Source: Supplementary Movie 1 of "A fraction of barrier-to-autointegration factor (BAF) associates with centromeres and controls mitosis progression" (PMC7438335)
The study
The authors work in cultured Drosophila S2 cells on BAF, a chromatin-binding nuclear envelope protein, and test what the centromere protein CENP-C and a phosphatase it recruits do to BAF and to cell division.

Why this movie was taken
It is a control for live imaging of division. Endogenous CENP-C is depleted by RNAi and the cells carry an RNAi-resistant, full-length GFP-tagged CENP-C (per the supplementary description; the main text cites this movie less specifically). Left panel: transmitted light, projection of three z-planes. Right panel: merged fluorescence, maximum projection of all planes; red is Nup-107::mRFP, a nuclear pore component labelling the nuclear envelope, green is GFP::CENP-C, a centromere marker. One stack every 2 min; 57 frames. The printed clock (hours:minutes) runs from -00:44 to 01:08; zero is a reference point set by the authors. No scale bar; neighbouring cells are also in view.

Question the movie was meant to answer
How do the nuclear envelope and centromere signals change over time in a control cell around mitosis, and how long do the changes take?

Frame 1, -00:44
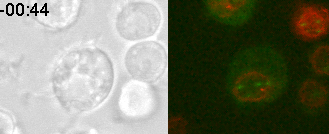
The central S2 cell is still before nuclear envelope breakdown. Nup-107::mRFP, a nuclear pore component, outlines an essentially continuous, oval, off-centre nucleus, and GFP::CENP-C sits inside it in a few discrete foci. These foci are probably clustered centromeres, since there are fewer than the chromosomes would give singly. Transmitted light shows a smooth nuclear area beside granular cytoplasm, with no visible spindle or cleavage furrow. Interphase or early prophase both fit; one frame cannot separate them.

CENP-C links centromeric chromatin to the outer kinetochore, which binds spindle microtubules. BAF, not imaged here, bridges DNA to inner-envelope proteins. In other work, phosphorylation at mitotic entry loosens BAF from chromatin, and dephosphorylation at exit lets it return and help the envelope re-form. Fly cells also tend to keep membranes around the spindle, so pore disassembly need not mean complete loss of the envelope.

The experiment asks whether CENP-C and its phosphatase contribute to this cycle. Here the RNAi-resistant full-length CENP-C replaces the depleted protein, so the cell should set normal timing. The focal GFP shows the fusion reaching centromeres, while the diffuse haze through the cell is probably unbound fusion protein plus autofluorescence. Neighbours also have Nup-107 rims, with differing brightness that probably reflects expression level.

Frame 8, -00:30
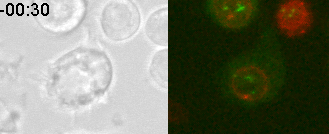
The central cell is still before envelope breakdown, and its nucleus has changed shape without opening. By about -00:34 the Nup-107 rim has gone from a flattened oval to nearly circular, and it stays continuous, so pores remain assembled. Rounding could mean swelling before mitosis or release of cytoskeletal pressure, but a flattened nucleus turning to face us would look the same in projection. Some turning is likely: a persistent bright Nup-107 patch, probably a local pore cluster or envelope fold, shifts along the rim while the few CENP-C foci rearrange inside. Those foci neither align nor separate into sets, so nothing yet suggests spindle attachment.

The cell body is also active. Its edge becomes ruffled, and from about -00:34 it draws out toward the neighbours above, with diffuse GFP filling the extension. This is probably actin-driven protrusion, and it argues that mitotic rounding has not begun.

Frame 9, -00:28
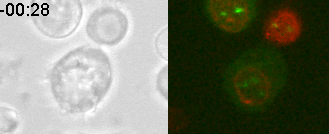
The central cell has pulled in the extension it had sent toward its neighbours and become more compact. Its outline is now a smooth, broad oval, and the diffuse GFP that filled the extension is back within the cell body. Loss of attachment at the tip followed by actomyosin contraction would do this within one 2-min interval. The strongly Nup-107-positive neighbour has moved closer, so it may have been tethered and drawn in, though loosely attached cells can also drift. Retraction could be the first step of mitotic rounding or ordinary edge turnover; a few small projections remain.

The nucleus has not clearly opened. The Nup-107 rim is fainter and patchier than before, but its outline and the persistent bright patch are still there. Early pore loss is possible, but so is a shift of the nucleus within the imaged depth. The CENP-C foci stay few and scattered inside the rim, with no alignment to suggest spindle capture.

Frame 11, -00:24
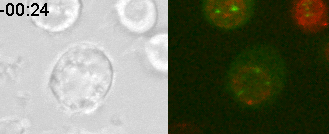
The central cell keeps its nucleus closed while its centromeres take up new positions inside it. The CENP-C foci, some of which lay well inside the Nup-107 outline, now sit close to it as about three separate, fairly compact spots. Chromosomes condensing against the envelope in prophase could do this. So could a nucleus rolling in place, because a centromere on its upper or lower surface looks central in a projection and peripheral once carried to the side. The foci show no alignment or paired separation that would suggest spindle attachment.

The Nup-107 rim was still clear at -00:26 and is patchier now, but its outline and bright patch persist. That weakens the earlier suggestion of early pore loss.

The cell body stays compact and becomes rounder, so the retraction has held, which fits early mitotic rounding without proving it. The strongly Nup-107-positive neighbour has turned and moved away, so any tether did not last, and drift now better explains its movement.

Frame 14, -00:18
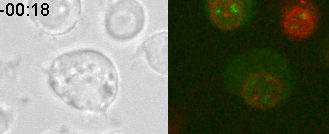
The central cell still holds its nucleus closed, and that nucleus is probably rolling as it settles toward one side of the cell. The persistent Nup-107 patch sat on the rim at -00:24 and now lies inside the outline. A patch on the envelope would do this if it were carried onto the upper or lower surface. The CENP-C foci also leave their peripheral positions and reappear inside the outline, fainter and less compact. Rolling therefore explains their earlier peripheral placement better than prophase condensation does, although chromatin movement within the nucleus could contribute. The foci show no alignment.

The Nup-107 rim is a thin, nearly continuous circle again, so pores remain assembled, and the nuclear area stays smooth, bordered by cytoplasmic granules and vesicles.

The cell body has broadened and become asymmetric, with a tapered side and small projections. The rounding noted at -00:24 has not held, so it was probably ordinary shape turnover, not committed mitotic rounding.

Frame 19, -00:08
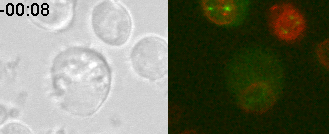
The central cell is rounding up again with its nucleus still closed, so this may be the approach to mitosis. The tapered side is drawn in gradually from about -00:14, and by -00:08 the cell is narrower and nearly circular, with fine projections at its edge. Mitotic rounding through cortical actomyosin would do this, but the rounding at -00:24 reversed, so shape alone cannot settle it.

The nucleus now lies against one side of the cell, and granules and vesicles collect on the other, leaving a smooth nuclear region. The Nup-107 rim stays closed, though weaker than at -00:30, so pores have not obviously dispersed. The persistent Nup-107 patch is no longer distinct, perhaps carried out of view or dispersed.

The CENP-C foci finish a gradual fade: their contrast had already halved between -00:24 and -00:18, and they are now hard to separate from the haze. A neighbour's foci stay bright, which argues against bleaching or defocus of the whole field. Because the view combines all planes, a change in depth would matter only if the centromeres neared the edge of the stack. Clusters may instead be breaking up into dimmer single centromeres as chromosomes condense, but the number of visible foci does not rise. Loss of CENP-C from centromeres is not established. No spindle or chromosome alignment is visible.

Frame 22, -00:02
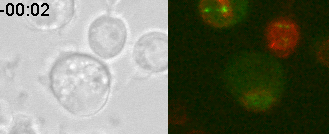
The central cell's nucleus becomes a shallow lens against the cell edge and may be starting to change its envelope, but it has not clearly opened. The near-circular Nup-107 outline of -00:08 flattens by -00:06 and stays flat, so this is not flicker. The rim also becomes blurred and uneven, and by -00:02 Nup-107 is clearest along the upper border and at the two ends. Early pore disassembly would blur it, but so would a disc-shaped nucleus tilting toward edge-on, which is plausible given its earlier rolling.

GFP::CENP-C in the nuclear region brightens from about 1.4 to nearly 2 times the cytoplasmic level, most of it between -00:08 and -00:04, and coarse patches reappear within it. The protein is therefore still retained by the envelope or bound to chromatin, which argues against free mixing. The patches are probably groups of centromeres coming back into view or drawing together, perhaps helped by the edge-on view, but single centromeres cannot be counted and none are aligned.

The cell body stays compact and becomes smoother, strengthening the case for mitotic rounding. The strongly Nup-107-positive neighbour moves up against it while its foci rearrange, probably by drifting and turning.

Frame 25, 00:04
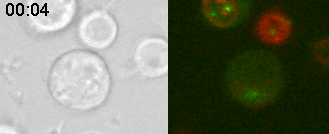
The central cell has entered mitosis: its nuclear pores come apart and the nucleus stops being a closed compartment. The Nup-107 outline is still traceable at -00:02 but is replaced by a filled haze over the nuclear region at 00:00, with no continuous rim afterwards. The haze fades to a little under half its -00:02 strength by 00:04, so Nup-107 leaves the rim faster than it leaves the region. Neighbours keep their Nup-107 signal, so bleaching or field-wide focus loss is unlikely. In other cells, mitotic kinases such as Cdk1 drive this disassembly. In S2 cells, electron microscopy shows layered membranes around early prometaphase chromosomes, some still carrying pores [PMC6003134], so the haze may be pore protein held there.

GFP::CENP-C, patchy across the whole nucleus at -00:02, gathers from 00:00 into a compact cluster lying along the nearby cell edge. Its signal above cytoplasm stays nearly constant as the area shrinks, so gathering explains most of the change and loss into the cytoplasm little. Microtubules capturing kinetochores would do this, but no metaphase plate can be resolved.

The cell becomes almost perfectly round, and the smooth nuclear area disappears among granules, although transmitted-light focus also shifts. Zero therefore probably marks envelope breakdown, and the blurred rim at -00:02 was probably early disassembly.

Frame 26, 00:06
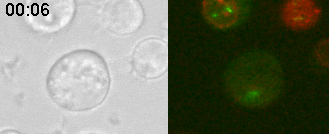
The central cell stays in early mitosis, probably prometaphase, and moves little further in these 2 min. Its CENP-C signal remains one compact, uneven cluster near the cell edge, where the nucleus lay before breakdown. The cluster becomes slightly smaller and brighter at its peak, which could reflect kinetochores being pulled together by microtubules, but also simple tilting. The centromeres have neither reached the cell centre nor formed a clear plate, so chromosome alignment is probably incomplete, although the spindle itself is unlabelled.

No Nup-107 rim returns, so pore disassembly is sustained and not a momentary loss of focus. The weak Nup-107 haze around the chromosomes persists almost unchanged, so dispersal of the pore protein is not finished. The cell also stays rounded, with granules spread through the former nuclear region.

The strongly Nup-107-positive neighbour moves away, and its CENP-C foci now form a short bar. This resembles a metaphase plate, but a rolling cell would also bring separate foci into line, and its earlier drifting and turning favour that.

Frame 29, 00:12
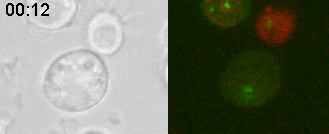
The central cell remains in prometaphase, and a spindle is probably organising around its chromosomes. The CENP-C cluster, a short band lying along the cell edge at 00:06, loses that orientation from about 00:10. By 00:12 it is narrower, with a few separable foci stacked inward from the edge, and sits slightly farther from it. Microtubules pulling on kinetochores would gather and turn centromeres this way, though tilting could account for much of the change. The foci do not yet form a clear plate or split into two sets, so alignment looks incomplete and anaphase has not begun.

The Nup-107 haze around the chromosomes fades most clearly by 00:08, and by 00:12 little remains above the cytoplasm. Pore protein therefore takes about 10 min to disperse after the rim is lost.

From about 00:10 the granules and vesicles lie more toward the periphery, leaving a smoother interior. In S2 cells electron microscopy finds mitochondria mostly excluded from the spindle region [PMC6003134], but a focus change could contribute.

The strongly Nup-107-positive neighbour drifts up against this cell. Its CENP-C bar becomes a compact cluster by 00:10, and a smooth, round, nucleus-like area is visible, which strengthens rolling over metaphase.

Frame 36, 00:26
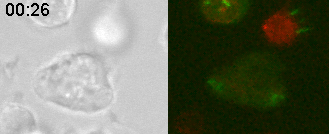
The central cell aligns its centromeres and then enters anaphase, moving the sister sets to opposite ends within about 4 min. From about 00:16 to 00:20 CENP-C forms a short bar, and at 00:22 it has split into two parallel bars lying side by side. The bar stands across the axis of separation, as a metaphase plate seen edge-on would, so alignment was probably complete even though the plate lay off-centre in the cell. Anaphase therefore begins between 00:20 and 00:22, 20-22 min after envelope breakdown. In other cells, APC/C triggers cohesin cleavage by separase, and then shortening kinetochore fibres and spindle elongation separate the sisters. Both movements probably contribute here, as the distance between the sets rises about sixfold from 00:22 to 00:26.

The cell loses its roundness from 00:24 and stretches along the separation axis, with a CENP-C set in each tapered end by 00:26. Spindle elongation with polar cortical relaxation could do this. No clear cleavage furrow is visible, and Nup-107 forms no rim around either set, so pore reassembly is not yet detectable.

The CENP-C streaks outside the strongly Nup-107-positive neighbour are probably its foci displaced by movement during the stack.

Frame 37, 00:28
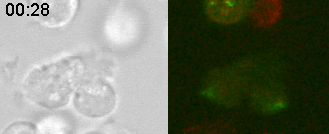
The central cell begins cytokinesis while its sister centromeres stay at opposite ends. Between 00:26 and 00:28 a deep cleft forms between the two CENP-C sets, dividing the cell into a larger, tapered lobe and a smaller, round one. In other animal cells, the spindle midzone activates Rho at the equator, and an actomyosin ring then draws the membrane in. The cleft is much deeper on one side, and the lobes still appear joined on the other, so furrowing is probably lopsided and incomplete, although tilt could exaggerate this. The furrow becomes clear 6-8 min after anaphase onset.

The two CENP-C sets move about a fifth farther apart, reaching their greatest separation, and lie near the outer edge of each lobe, which fits late anaphase with continued spindle elongation. A small Nup-107 spot beside the set in the smaller lobe rises above the surrounding cytoplasm, while nothing clear appears at the other set. This is probably the first pore protein returning to chromatin, but it is weak, seen in one frame and not a rim.

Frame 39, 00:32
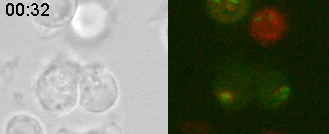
The central cell is leaving mitosis: pore proteins return to the segregated chromosomes while the two daughters round up. By 00:30 Nup-107 forms a short curved line beside the smaller lobe's CENP-C set and weaker signal beside the other, and by 00:32 it is clear at both, now stronger in the larger daughter. The faint signal at 00:28 was therefore probably the start of recruitment. Pore components are clearly back 8-10 min after anaphase onset and 30 min after breakdown, but no closed rim is visible yet.

At 00:30 Nup-107 lies on the midzone-facing side of CENP-C in both daughters, as expected if centromeres lead poleward and pores assemble on trailing chromatin. By 00:32 it still does in the smaller daughter but largely overlaps CENP-C in the larger. In other cells, mitotic kinase activity falls and phosphatases allow this reassembly; BAF's return is not visible here.

The furrow becomes a nearly straight boundary between two round daughters, one still somewhat larger than the other, and a bleb-like bulge beside it at 00:30 is much reduced by 00:32. Cytoplasm may have redistributed, though tilt could contribute. The CENP-C sets draw closer, suggesting that spindle elongation has ended. Abscission cannot be judged.

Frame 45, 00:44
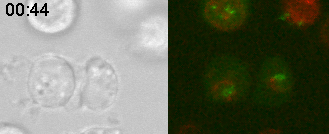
Both daughters are rebuilding a nucleus around their segregated chromosomes, and the larger one is ahead. There Nup-107 spreads from a short line into a broader patch by 00:36, becomes hollow from about 00:40, and by 00:44 is a small, uneven ring around most of the CENP-C cluster. The smaller daughter has only a tight crescent beside its CENP-C. Pores are therefore probably spreading over the chromatin surface as it decondenses, and one daughter has an almost complete pore outline 22-24 min after anaphase onset, although its closure is not proven. CENP-C remains clustered to one side of the smaller daughter's nucleus, so the polarised anaphase arrangement probably persists there.

That arrangement changes its orientation. In the larger daughter, CENP-C faces its sister from 00:34 to 00:38 and then shifts to another side, and both nuclei leave the outer cell edges. Nuclear recentring or rotation could do this once the spindle disassembles, but whole-cell turning is likely too, because the smaller daughter slides along its sister and returns by 00:42.

By 00:44 the daughters have drawn slightly apart, with faint material between them. A cytokinetic bridge may remain, so abscission is unresolved.

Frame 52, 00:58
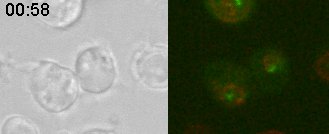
The larger daughter keeps the small pore-containing outline it built, while its sister is still enclosing its chromosomes. In the larger daughter, Nup-107 remains a patchy ring around CENP-C throughout; at about 00:52 it is strongest as two lines flanking CENP-C, and by 00:58 it is a ring again. The brief change of appearance is probably nuclear turning rather than loss and regrowth, and the ring barely enlarges. In the smaller daughter, a one-sided crescent becomes a small, rounded outline with CENP-C at one edge. Continued pore assembly would do this, but turning also brings more envelope into view, and closure remains unproven 36-38 min after anaphase onset. A small Nup-107 spot persists outside the larger daughter's nucleus, perhaps pore protein left on cytoplasmic membrane.

The smaller daughter's CENP-C swings round the nucleus while Nup-107 moves oppositely, so the polarised nucleus probably rotates, alone or with its cell. CENP-C broadens at 00:48-00:54, then tightens, which fits a cluster passing face-on.

The daughters press together again by 00:52, so the earlier separation was not lasting; abscission remains unresolved.

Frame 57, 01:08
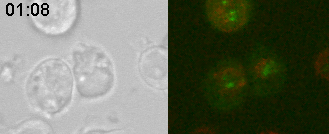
Both daughters are returning toward interphase, with their cortex becoming active again while their nuclei recover at different rates. The larger daughter puts out a tail-like extension by 01:04 and has largely withdrawn it by 01:08; its sister develops fine projections and a ruffled edge from 01:04. Renewed actin-driven protrusion would do this as mitotic cortical tension falls, and it resembles the edge activity before division.

In the larger daughter, Nup-107 runs all the way round the nucleus at 01:02-01:04, about as strong along the rim as shortly before breakdown and nearly as even. The outline widens slightly by 01:08, probably through nuclear growth, to roughly two-thirds of the mother nucleus's diameter. CENP-C stays clustered toward one side of it. The smaller daughter's Nup-107 remains patchy and mostly on one side. Its CENP-C shifts around that side and broadens by 01:08, through nuclear turning or centromere spreading.

One nucleus has therefore regained an apparently continuous pore rim about 40-44 min after anaphase onset, while its sister visibly has not by 01:08; neither view shows whether the membrane is sealed. The outlying Nup-107 spot persists in the larger daughter. The sisters stay in contact, so abscission remains unresolved.

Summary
This S2 cell takes its nucleus apart, separates its sister centromeres and builds two nuclei, while its cortex changes shape in step. Before division the Nup-107 rim encloses a few CENP-C foci, and the nucleus probably rolls. The cell rounds transiently at -00:24, then lastingly from about -00:14. The rim blurs by -00:02 and is lost by 00:00-00:02 as nuclear pores disassemble, but a Nup-107 haze stays around the chromosomes and fades until about 00:12. CENP-C gathers into one cluster, probably as microtubules capture kinetochores, forms a plate-like bar at 00:16-00:20, and has split into two parallel bars by 00:22. The cell elongates, and a lopsided furrow is clear by 00:28. Nup-107 is back beside the segregated centromeres by 00:30. It forms an almost complete ring in the larger daughter by 00:44 and runs all the way round by 01:02-01:04, while the smaller daughter's envelope signal is still one-sided at 01:08. The cortex is active again by then. In other cells, mitotic kinases drive this disassembly and phosphatases permit reassembly, with BAF reconnecting chromatin to envelope, as shown in flies [PMC11379398]; neither the enzymes nor BAF is visible here.

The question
The movie answers most of this for one cell. The Nup-107 rim is lost within about 2-4 min (-00:02 to 00:02), and the pore protein left around the chromosomes falls to a little under half by 00:04 and close to cytoplasmic level by 00:12. Centromeres gather from 00:00, align at 00:16-00:20 and separate between 00:20 and 00:22, so breakdown to anaphase lasts about 20-22 min. Nup-107 return is probable in one daughter at 00:28 and clear in both by 00:30, 8-10 min after anaphase onset. The larger daughter has an almost complete pore outline about 22-24 min after anaphase onset and an apparently continuous one after about 40-44 min; the end of reassembly in its sister is not captured. Nup-107 reports pores, not membrane sealing, and BAF is unseen. This is one control cell, so it shows neither variability nor what CENP-C or its phosphatase contributes.

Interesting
1. Nup-107 first returns on the midzone-facing side of CENP-C in both daughters (00:30), and stays mainly there in the smaller one, while in the larger it overlaps CENP-C by 00:32. Kinetochore microtubules may delay pore assembly near centromeres, or centromeres may simply lead the chromatin. The placement is fairly certain, the cause is not. Imaging chromatin, microtubules and membrane together, with microtubules removed after anaphase, would test this.

2. CENP-C foci fade gradually before breakdown (contrast halves from -00:24 to -00:18 and is lowest near -00:08), then nuclear CENP-C brightens from -00:06 and condenses into a compact cluster, while a neighbour's foci stay bright. Clusters may disperse into dimmer single centromeres before regathering, the nucleus may have neared the edge of the imaged stack, or CENP-C may exchange; in fly cells new CENP-C is recruited in both interphase and mitosis [PMC3093364]. The fade is certain, the cause is open. Deeper, thinly sectioned stacks with FRAP, or photoconverted CENP-C, would separate these.

3. The two daughters recover their nuclei at different rates: the larger one has a nearly complete pore ring by 00:44, when the smaller has only a crescent beside its centromeres. The difference persists to 01:08, so a passing view is unlikely, though tilt could exaggerate it. The smaller nucleus may have less pore protein or slower chromatin decondensation, or its envelope may be seen at an unfavourable angle. Three-dimensional imaging of pores with a nuclear import reporter would show whether the smaller nucleus really closes later.

